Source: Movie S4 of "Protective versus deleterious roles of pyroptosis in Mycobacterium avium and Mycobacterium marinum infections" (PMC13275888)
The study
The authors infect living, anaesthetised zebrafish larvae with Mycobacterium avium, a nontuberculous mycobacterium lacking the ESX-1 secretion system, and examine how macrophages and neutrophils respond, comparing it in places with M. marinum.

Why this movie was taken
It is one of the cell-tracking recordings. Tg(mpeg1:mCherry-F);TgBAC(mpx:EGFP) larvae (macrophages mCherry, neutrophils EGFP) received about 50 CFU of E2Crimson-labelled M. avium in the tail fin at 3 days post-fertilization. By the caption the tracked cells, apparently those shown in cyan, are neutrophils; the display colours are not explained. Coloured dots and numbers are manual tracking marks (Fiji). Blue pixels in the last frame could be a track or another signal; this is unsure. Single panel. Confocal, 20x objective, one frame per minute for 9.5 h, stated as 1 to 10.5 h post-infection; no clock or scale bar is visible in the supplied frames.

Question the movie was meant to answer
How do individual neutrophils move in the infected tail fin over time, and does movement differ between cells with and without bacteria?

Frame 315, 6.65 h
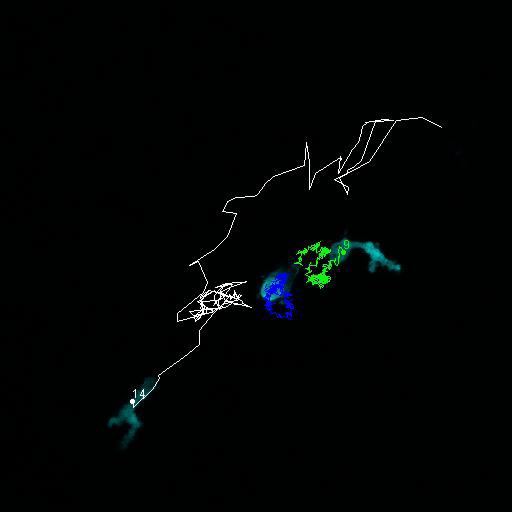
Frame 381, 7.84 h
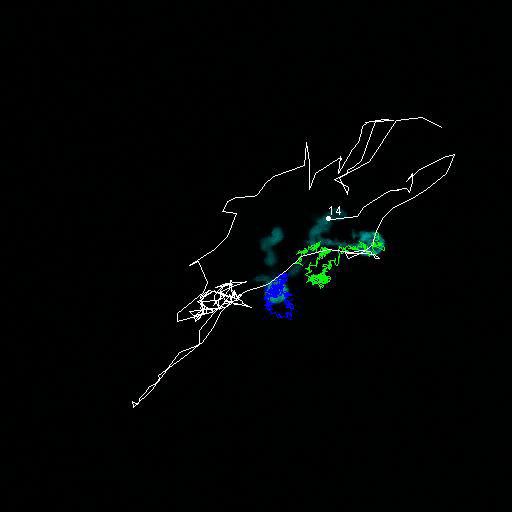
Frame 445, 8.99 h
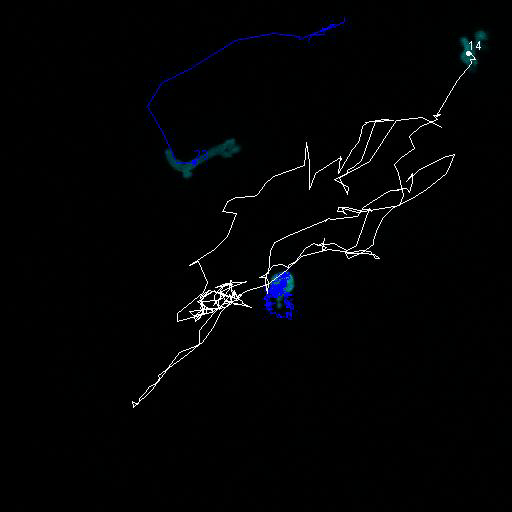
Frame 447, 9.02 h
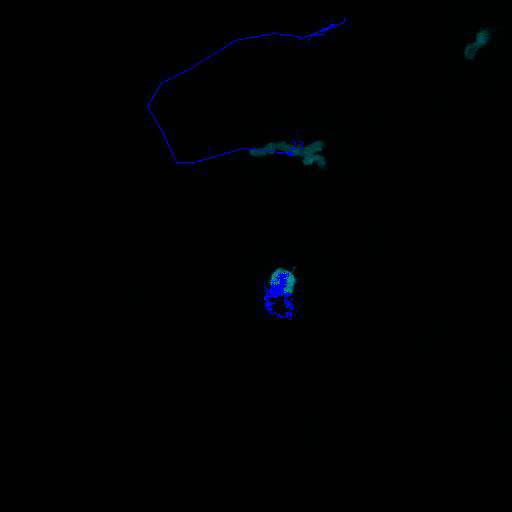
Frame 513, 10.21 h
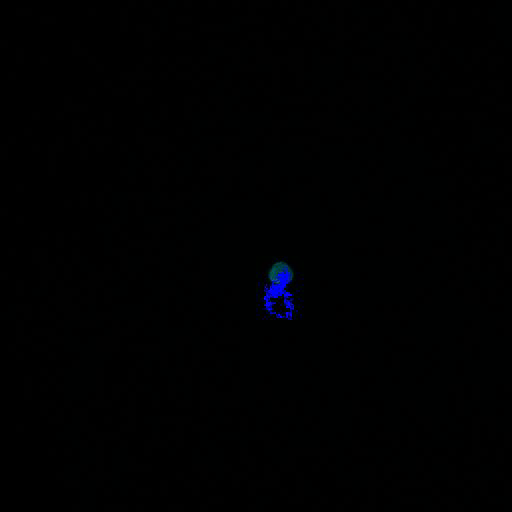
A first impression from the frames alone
An outward-creeping neutrophil breaks into scattered EGFP pieces rather than rounding up. At 8.05 h most of 9's EGFP lies in a long arm. By 8.32 h there are separate compact pieces spread wider than a normal cell body, and they dwindle over the next half hour. This end differs from 7 and 10, which dimmed as intact round bodies. The notes report a macrophage touching 9 at the time of break-up and far-red signal over its body, so break-up could scatter bacteria or antigen away from the site. Tearing of an over-stretched cell, apoptotic fragmentation and shedding of arm cytoplasm all remain open.

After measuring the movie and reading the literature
Caught escaping neutrophil sheds its arms as pieces
One bacteria-carrying neutrophil, which the paper shows as leaving the infection site, was seized by a macrophage about half an hour later: its body lost its green label while its long arms came off as separate green pieces, a sequence seen in one cell only.

This rests on one cell in one larva, with no z-stack, death marker or separate bacterial channel, so the cause is inferred. The break-up itself is seen. Until frame 398 neutrophil 9 is a round body that throws out and withdraws a long arm. The arm thins at 395, beads at 399 and snaps by 400; four pieces, then five, lie apart around the body. The largest holds a steady 24,000-26,500 counts for 17 minutes, so it is a sealed piece, not leaking debris. A scan of 572 frames found one such burst, though it cannot see beneath track overlays.

Movie S3 is the macrophage channel of the same recording. Macrophage 15 comes at the cell, reaches the body at 396-397 and covers it by 398-401; a second, faint macrophage overlaps the arm's neck as it breaks. The body's EGFP falls from about 70 to 3-9 in ten minutes while its spot in the S3 channel persists to the last frame. Green lost and cargo kept is the published signature of a laden neutrophil eaten by a zebrafish macrophage. I read this as engulfment with severed arms, at about 65%.

Several measurements pull the other way. The spot was there before contact, so its persistence does not prove engulfment. The neck thinned before the macrophage reached the body, which leaves apoptosis (18%) or tearing (10%) open. Neither of the two engulfed neutrophils arrowed in Fig. 2a scatters pieces in S1. Only one of five pieces clearly travels with a macrophage and dims; the lowest bead was covered by macrophage 15, left behind, and vanished only at about 439. Piece A moves quickly and disappears in one minute, fate unknown. Total EGFP cannot be balanced. Scattering of bacteria is not supported, since the focal signal stays with the body.

The useful point concerns the paper. S2 matches S4 minute by minute, and neutrophil 9 appears to be arrow 2 of Fig. 2b, shown as a reverse-migrated infected neutrophil. The clip ends at 06:04. About 33 minutes later this cell is seized, its body having moved about 12 pixels between frames 360 and 393. The paper lists engulfment and reverse migration as two outcomes; in one of the two arrowed cells they look successive. The other 27 or more scored cells are untested, and Fig. S3's images could not be opened. The clock also puts the event near 7.6 hpi.

Engulfment of infected neutrophils is in the paper, and neutrophil fragments are known in wounds. What is left as new is an incomplete capture of one showcased escaper.

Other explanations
(1) Apoptotic fragmentation already under way when macrophages arrive (about 18%). For: blebs and beads; neck at 395 before soma contact. Against: the arm was still being retracted and re-extended each minute to 394, and severing coincides with contact. Needs a caspase or annexin marker; not available. (2) Self-tearing of an over-stretched arm, contact coincidental (about 10%). For: neck at 395. Against: similarly long arms at 387-392 and in S2 were withdrawn without breaking. Does not explain soma EGFP loss. (3) Lysis or NET/balloon release (about 4%): against, pieces retain EGFP for 15-35 min and no haze is seen; no DNA dye. (4) Connected branches out of plane, or another neutrophil (about 3%): pieces move independently and 14 is followed separately, though 14 overlaps the lower-left piece at 405-411 and the top piece at 425-428. Piece A's fate is undetermined: carried by macrophage 15, self-moving, or leaving the imaged volume.

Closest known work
PMC6746390 (opened, passages): nearest. Whole bead-laden mpx:EGFP neutrophils efferocytosed by zebrafish macrophages, EGFP lost fast and cargo signal kept; also mentions cytoplasmic fragments passing from living neutrophils to macrophages in wounds. Left as new: arms severed and left outside at capture, in a mycobacterium-laden cell, not in the passages read. PMC13275888 (source, opened): engulfment and reverse migration as two outcomes; left as new: one arrowed reverse-migrating cell is later captured. PMC8298094 (opened, passages): stretching, budding and release of EGFP balloons and debris from swarming neutrophils in wounds; differs by being DNA-containing, PI-positive and not tied to macrophage seizure. PMC13419584 (opened, passages): motile anuclear neutrophil cytoplasts in mouse lung; bears only on piece A. PMC5105078 (opened, search words gave nothing useful). PMC4661044 seen as abstract only.

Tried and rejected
Bleaching or focus loss as cause of the soma's dimming (pieces stay bright, S3 spot persists); spliced frames (continuous motion, S2 clock agrees); all pieces being neutrophil 14 (followed separately). Dropped: total EGFP conserved (one-frame jump in the lower-left piece and overlay masking); pieces scatter bacteria (no separate bacterial channel, focal S3 signal stays with the soma); all pieces eaten (uptake-like travel and dimming in 1 of 5 only); piece A crawls by itself (macrophage 15 was touching it); a general habit of arm shedding (one burst in 572 frames, 0 of 2 in S1). Not run: Fig. S3 images, S5/S6, caspase/nuclear/z tests.

